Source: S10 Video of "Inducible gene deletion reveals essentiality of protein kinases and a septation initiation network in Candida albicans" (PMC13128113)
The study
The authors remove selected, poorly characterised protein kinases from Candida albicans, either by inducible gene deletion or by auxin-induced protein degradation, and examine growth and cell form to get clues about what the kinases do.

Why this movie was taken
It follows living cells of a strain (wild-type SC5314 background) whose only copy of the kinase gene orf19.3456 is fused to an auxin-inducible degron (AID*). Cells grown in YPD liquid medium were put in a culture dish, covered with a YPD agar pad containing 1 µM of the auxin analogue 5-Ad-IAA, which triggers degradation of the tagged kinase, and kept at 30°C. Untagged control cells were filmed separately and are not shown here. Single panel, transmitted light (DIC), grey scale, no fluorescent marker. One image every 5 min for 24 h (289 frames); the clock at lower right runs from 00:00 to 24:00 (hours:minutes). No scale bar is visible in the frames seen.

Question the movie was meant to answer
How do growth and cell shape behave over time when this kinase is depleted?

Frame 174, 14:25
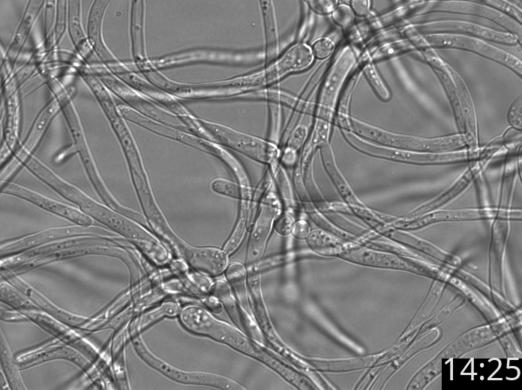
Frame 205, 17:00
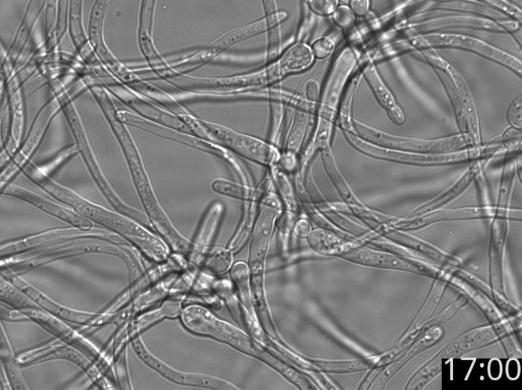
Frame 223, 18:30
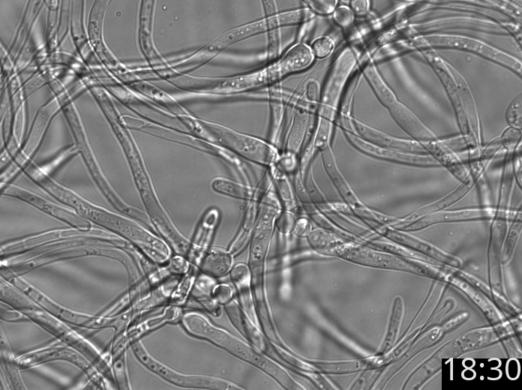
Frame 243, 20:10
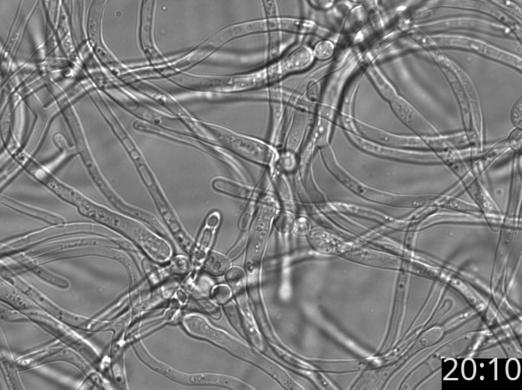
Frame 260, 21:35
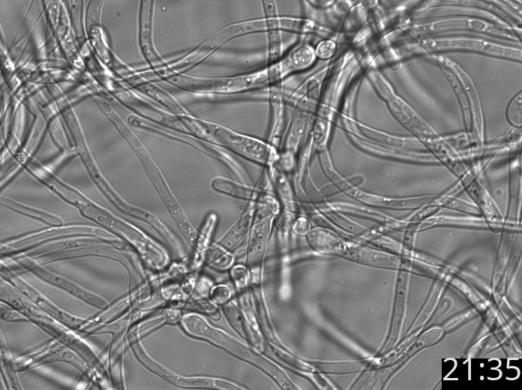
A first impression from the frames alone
Three neighbouring structures lose volume or change contents within one five-minute step. Seen: between 18:25 and 18:30 the tube narrows and its tip draws back with refractile contents, the base beside it narrows, and a nearby filament turns refractile. Inference: a shared cytoplasm without working septal barriers, so one rupture drains several compartments, which would fit a septation defect. A shift of the group in the same step means a mechanical disturbance could be cause or consequence.

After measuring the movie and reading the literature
Neighbouring parts of a filamentous cell collapse together
In one event, in yeast that can no longer build cross-walls, a swollen filament shrank and fell still in the same five-minute step as two nearby filaments changed, as expected if they shared one interior, although that connection was not tested.

What could not be tested comes first: this movie has no septum marker, no dye for membrane rupture, no image between five-minute steps, and no septate filament control. The joint change is seen; its cause is inferred, from one event here and one comparable event elsewhere.

Candida cells depleted of the kinase orf19.3456 grow as long filaments that, according to the source paper, lack septa and eventually lyse. Near 18:30 several neighbouring structures in the lower group change together.

The event is real. Frame 223 is the largest change in the movie. Other regions do not move, so it is not a stage jump; the lower group shifts by under 2 px. The swollen base loses about a sixth of its width in one step and its hypha about an eighth, far beyond normal variation, and both stay narrow. Two of two neighbouring hyphae measured keep their width. Granules in base and hypha jostle before the step and are nearly still afterwards. A map of lost motion picks out the base, its hypha and the tube tip, plus two lower-right patches that probably continue that hypha. The tube, mother cell and down-left filament instead fill with refractile segments that shift for over two hours, so the parts did not end alike, and motion in the tube did not stop.

Tracing back, the base is a bud of a small mother cell that later also produced the down-left filament; the tube seems to rise from the same mother, but crossing hyphae hide its foot. Since stained filaments of this strain lack septa, one lysis of a single branched cell is the simplest account. It is not proved: the paper does find septa between attached yeast cells in the deletion mutant, and separate cells failing by contact remain possible. A mechanical snap may have been the trigger.

Sudden collapse or bursting occurs in three of five other movies. A hypha narrowing together with its side branches is clear in only one of the eleven large steps viewed there, in S14; in S12 a patch elsewhere in the field also lost motion. The untagged control shows none, but is short and yeast-form.

The paper reports lysis and missing septa and prints stills of this field without remarking on joint collapse. In Aspergillus, SIN kinase mutants are damaged extensively by echinocandin where septa limit damage in wild type. What is left as new is a live, drug-free Candida example of a known principle, modest in interest. Calcofluor and propidium iodide on live filaments, beside septate serum-induced hyphae, would settle it.

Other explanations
1) Local mechanical disturbance (pad slip, snap of a bent hypha) as trigger: about 15-20%; as whole explanation under 5%, since lasting narrowing and stilled granules need turgor loss. 2) Field-wide osmotic or pad event: under 2%; 2 of 2 measured neighbours kept width and most of the field kept motion. 3) Separate septated cells failing together through contact or local release of contents: about 20%; not excluded, since no septum marker exists and the parts ended differently. 4) Focus or stage artefact: under 2% for base and hypha; could add to the apparent tube narrowing. 5) Refractile segments are gas pockets, not retracted cytoplasm: about 15%, compatible with lysis; DIC alone cannot decide.

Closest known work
Nearest: PMC8376064 (opened, passages): Aspergillus fumigatus SIN kinase mutants without septa show extensive propidium iodide staining after echinocandin while septa limit damage in wild type; same principle, but another fungus, drug-induced, endpoint staining. PMC13128113 (opened, passages): same strain and movie, aseptate filaments that lyse, no single event followed. PMC8809332 (opened, passages): A. nidulans septation mutants survive wall stress poorly, and it cites Candida work to the same effect; no live collapse. PMC5656841, PMC5745230 (search hits, not opened): septal pore sealing limits cytoplasmic bleeding. PMC3687699 (Candida, wall stress and septation): could not be opened. What is left as new: time-resolved joint collapse without drug in Candida, seen in one event here and one in S14.

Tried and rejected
Whole-field drift or frame splice: rejected by regional registration. Main-movie steps 232, 260 and 281 are spread along other hyphae and were not shown to be collapses, so 223 is the only verified joint event in this movie. S14 motion-loss map: null high (3.5% against 7.8%), so that case rests on visible narrowing and one branch kymograph. S12 frame 210: motion loss 5.0% against null 0.16% along one long hypha, but a separate patch on the left also lost motion, which a shared interior does not obviously explain.

